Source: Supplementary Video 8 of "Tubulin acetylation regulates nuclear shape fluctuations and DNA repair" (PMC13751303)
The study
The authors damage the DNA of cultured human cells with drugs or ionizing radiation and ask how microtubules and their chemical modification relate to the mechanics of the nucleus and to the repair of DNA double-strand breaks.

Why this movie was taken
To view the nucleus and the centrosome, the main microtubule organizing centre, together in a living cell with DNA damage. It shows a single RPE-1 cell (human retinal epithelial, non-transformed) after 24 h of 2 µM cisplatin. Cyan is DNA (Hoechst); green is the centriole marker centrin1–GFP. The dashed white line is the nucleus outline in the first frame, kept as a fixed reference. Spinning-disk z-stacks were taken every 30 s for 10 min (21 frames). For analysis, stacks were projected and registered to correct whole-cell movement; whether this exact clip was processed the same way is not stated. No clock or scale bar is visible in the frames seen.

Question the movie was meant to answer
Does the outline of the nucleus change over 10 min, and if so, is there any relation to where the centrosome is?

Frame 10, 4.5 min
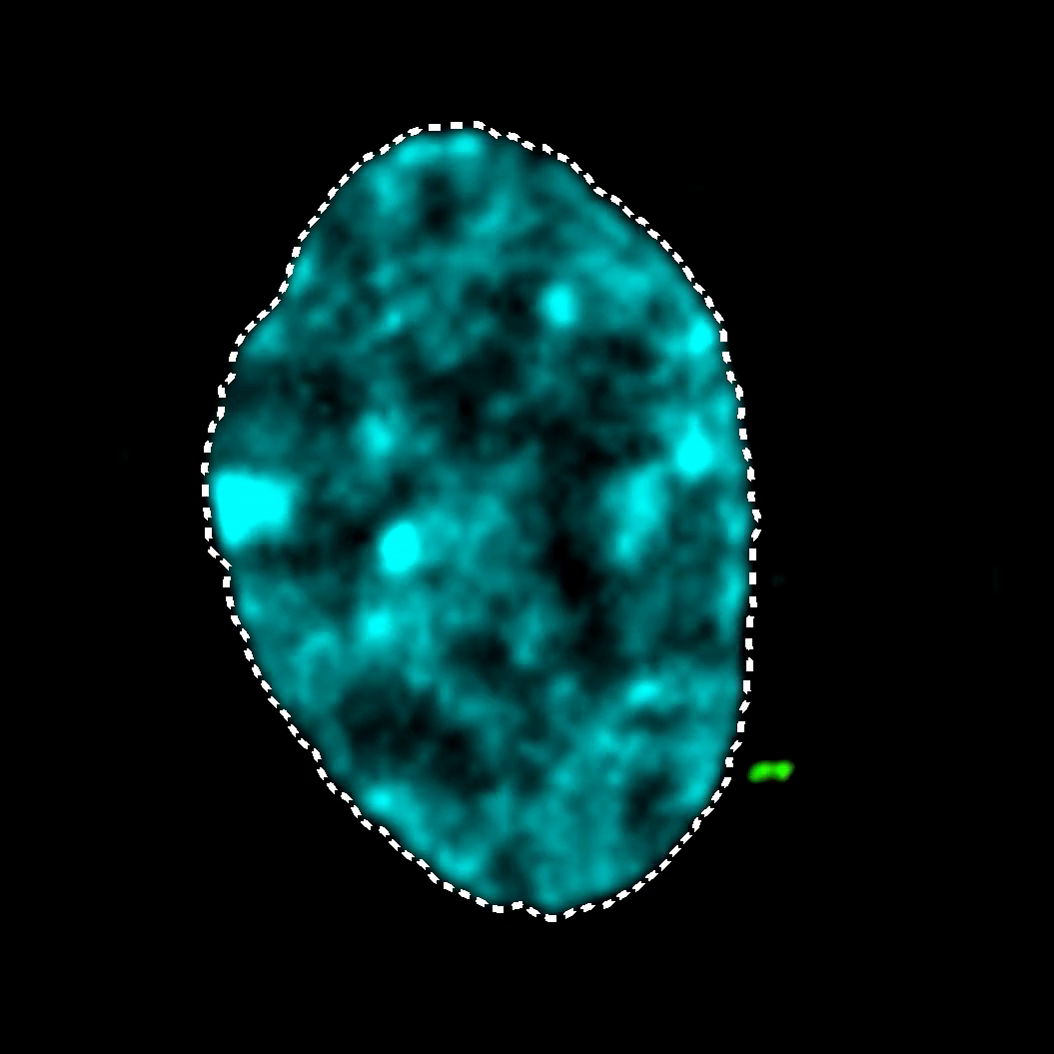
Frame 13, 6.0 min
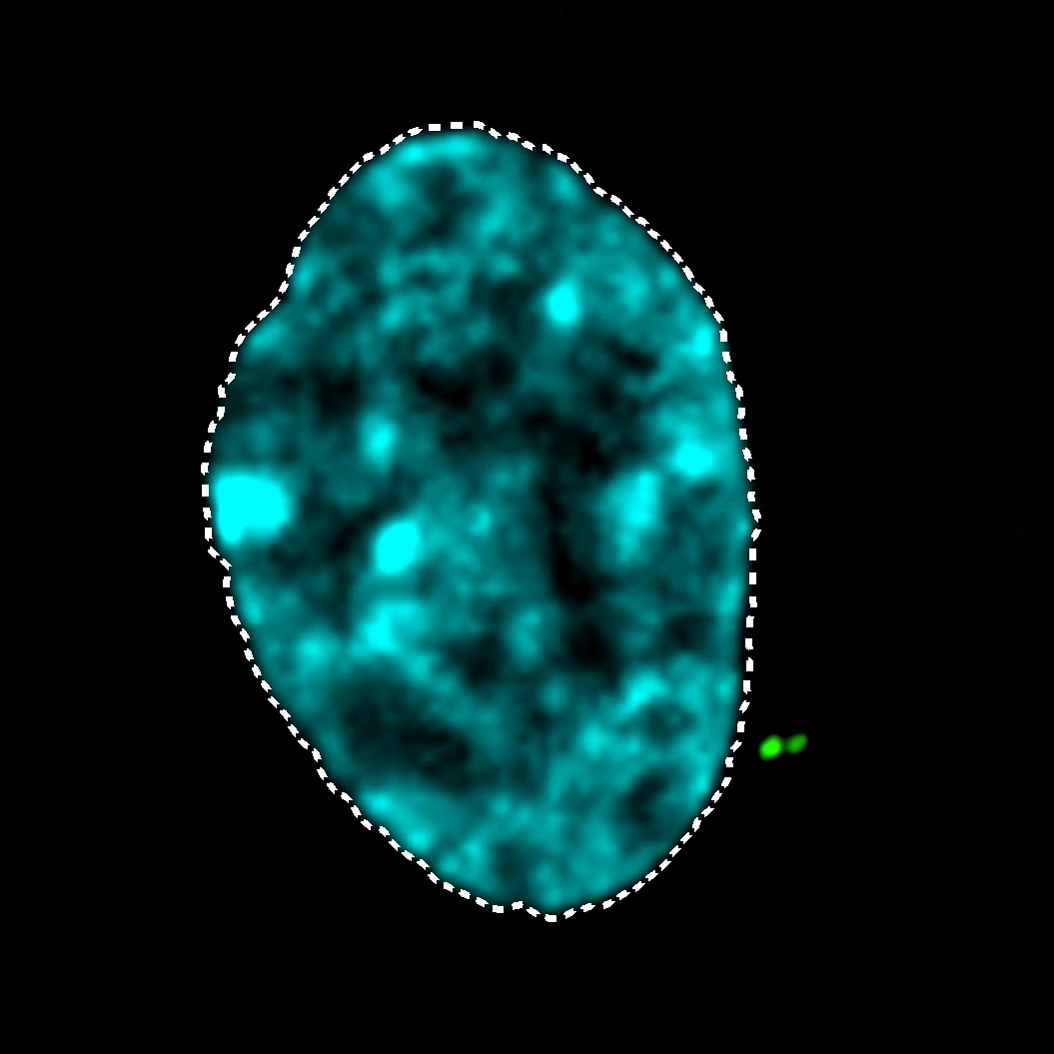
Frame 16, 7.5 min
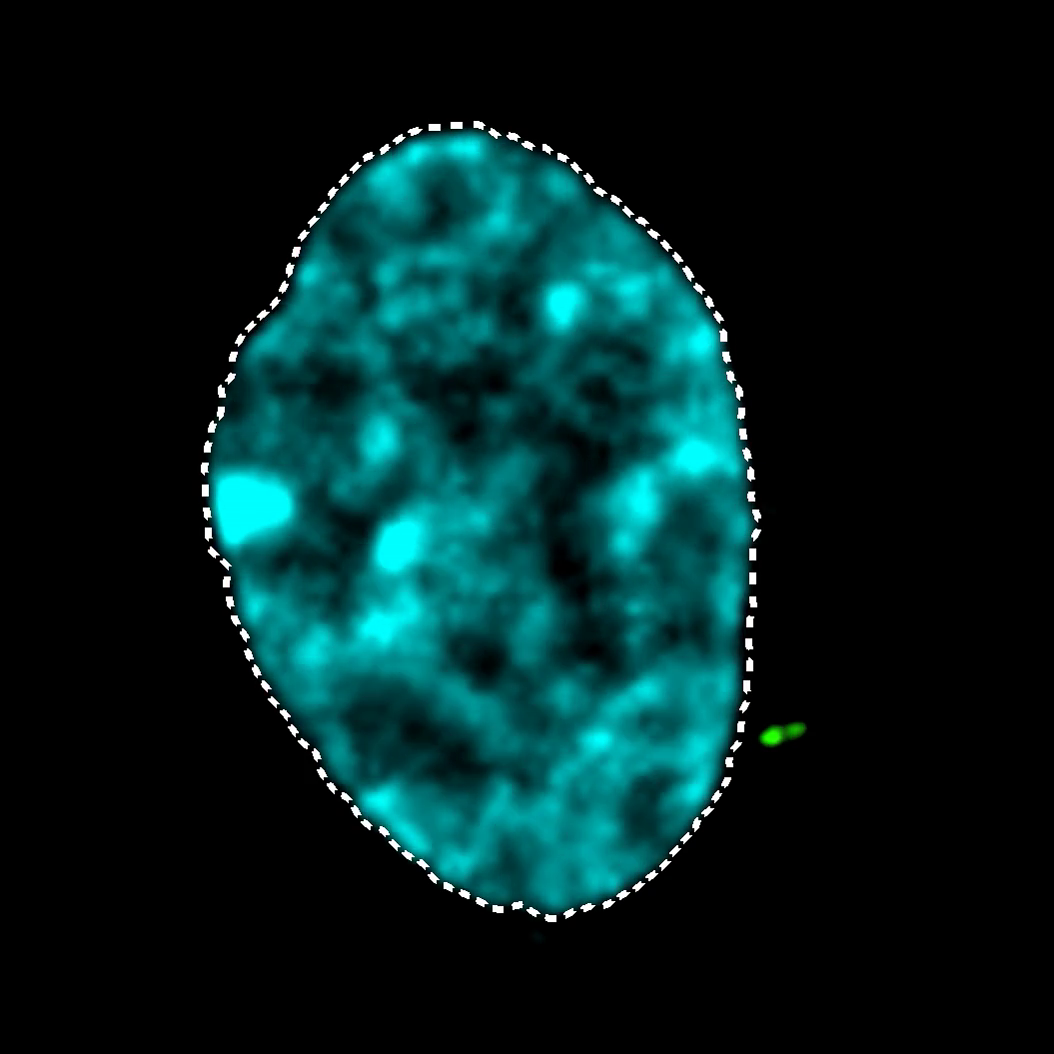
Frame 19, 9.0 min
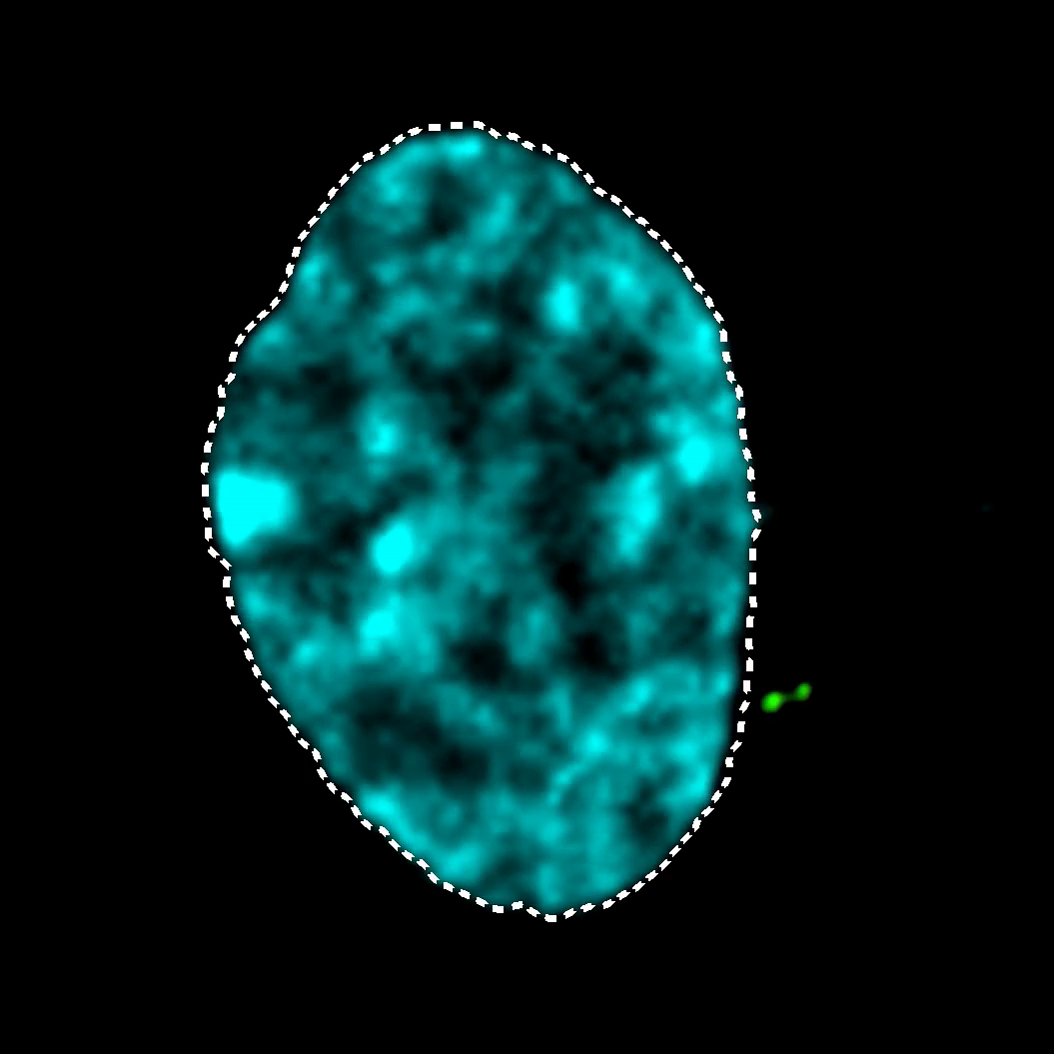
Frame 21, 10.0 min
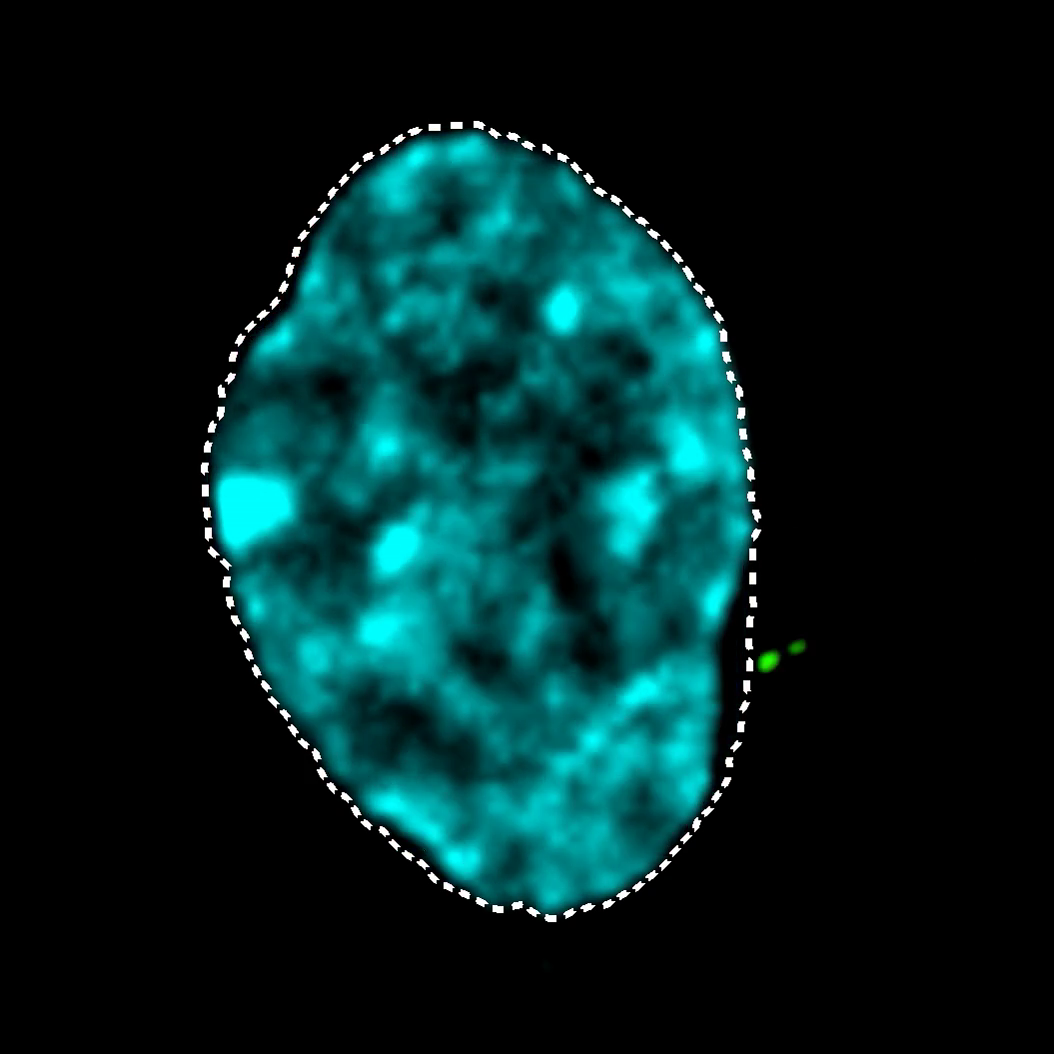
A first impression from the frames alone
The envelope begins to draw in ahead of the centrosome, before it arrives. Frames: at 8.0 min the inset is greatest on a stretch the centrosome has not reached, and the large hop follows between 8.0 and 8.5 min. The final dent centres near this stretch. Inference: the order could mean microtubules already reach ahead, that a shared force moves both envelope and centrosome, or that the centrosome moves toward a site that is already yielding. The last would reverse the simple cause and effect. The early inset is small and close to edge blur, so the order is tentative.

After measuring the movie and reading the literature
Nuclear dent starts slightly ahead of the centrosome
In the one drug-damaged human cell filmed with its centrosome, a shallow dent in the nucleus is deepest a short way ahead of the centrosome shortly before the two come level and the dent deepens; the movie cannot show which causes which, or whether the centrosome moved or the nucleus turned.

One cell, one dent: everything below rests on that. No other movie carries a centrosome marker, so repetition and causation are untested.

The nucleus of this cisplatin-treated RPE-1 cell stays nearly smooth for six minutes, then dents on the flank beside its centrosome. At 8.0 min the inset is deepest, 5-6 px, near y 668, while the centrosome is at y 725. The lead is about 58 px along the contour, near 1 µm if the nucleus is 18 µm long (inference). The rest of the outline moved in by at most 3.0 px. The lead at frames 17 and 18 survives all 27 choices of baseline, drift correction and threshold. A synthetic dent placed level with the centrosome was recovered there, not ahead.

Several measurements limit this. Frame 14 shows no lead. In frames 19-21 the deepest point sits slightly behind the centrosome. Before frame 15 the inset barely exceeds changes elsewhere. Chromatin near the site moved inward, but a control patch also wandered by several pixels. So 5 of 6 frames from 13 to 18 show a lead, of which two are firm.

The order does not establish reversed cause and effect. The centrosome's position relative to the nucleus was changing from about frame 9, while the inset is fitted to frame 12 with an interval of 5 to 15. The inset precedes arrival; whether it precedes departure is unresolved, and the fit leans against it. Microtubules reach beyond a micrometre (established knowledge), so a dent a little ahead needs no new mechanism.

It is also unclear that the centrosome moved. The authors' registration removes rotation. The centriole pair turns about 20 degrees in the same sense as the centrosome's 17 degrees of travel, as expected if the nucleus turned and registration spun the rest of the cell. The pair axis is noisy and lags at frames 17-18, so this is support, not proof. Unregistered data would settle it.

In video 7 a similar dent slides along the outline after it forms, so a dent is not always fixed to one nuclear patch.

The paper reports that larger fluctuations lie near the centrosome and that nocodazole abolishes them, using the time-averaged centrosome position and 30 degree bins. The lead seen here would be averaged away. Fig. 2 could not be displayed, and the peer review material mentions only proximity. The nearest other paper opened ties microtubules to invaginations in softened RPE-1 nuclei, without this timing in the passages seen. What remains new is a small offset in one cell.

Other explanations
(a) Nuclear rotation past a nearly still centrosome, about 33%. The paper's registration removes rotation (whether this clip was so processed is inferred from its steady interior). A test I added supports it: the centriole pair axis turns about 20 degrees counter-clockwise (roughly 7 degrees before frame 12, 27-28 at frames 20-21), the same sense and about the same size as the centrosome's 17 degree travel about the nucleus. Against: the axis scatters (-6 at frame 12) and is only 10-12 degrees at frames 17-18; the pair can also turn by itself. Rotation describes the movement only; microtubules could still make the dent.
(b) One shared force on envelope and centrosome, about 12%: fits deepening as they meet; no readout.
(c) The centrosome is drawn to a site that yielded first (reversed cause), about 6%: the final dent is at the early site, but relative motion began by frame 9, before the fitted inset at frame 12 (interval 5-15).
(d) Edge artefact, about 7% for frames 17-18, much higher for frame 13 alone. Against: synthetic dents recovered in place, 27 of 27 variants, stable edge width. For: control patches wander, early frames near noise.

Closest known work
Nearest: PMC13751303 (source, opened): same movie and same proximity of fluctuations to the centrosome, averaged over time. Left as new: the position of the early inset relative to the centrosome in this cell, and its closing over time.
PMC13672370 (opened, passages): microtubules accumulate at invaginations of softened RPE-1 nuclei after mitotic slippage and nocodazole relieves them; no centrosome-dent order in the passages seen.
PMC12174318 (opened, passages): microtubule-associated envelope invaginations and break mobility in BRCA1-deficient cells; invaginations scored in fixed cells; no centrosome order in passages seen.
PMC11586520 (search abstract only): fly germline centrosomes nucleate asters at distorted lamina.
PMC10791920 (search abstract only): LINC-dependent nuclear signal positions centrosomes in prophase RPE-1 cells.

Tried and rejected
First contour did not close; its output discarded. Drift rejected as cause: interior shift <=0.7 px. Focus or bleaching rejected: edge width steady, interior mean 90-100 grey levels. Dash-masking bias rejected with synthetic dents. Recovering the applied rotation from border fringes failed: background is clipped to zero; the centriole axis was used instead and favours rotation without proving it. An apparent inset from frame 7 at y 625-675 mostly vanished after removing translation and uniform shrinkage; not claimed. A lead in all of frames 13-18 rejected: frame 14 has none. Ten searches found no study of centrosome-versus-dent order; the search covers titles and abstracts only.

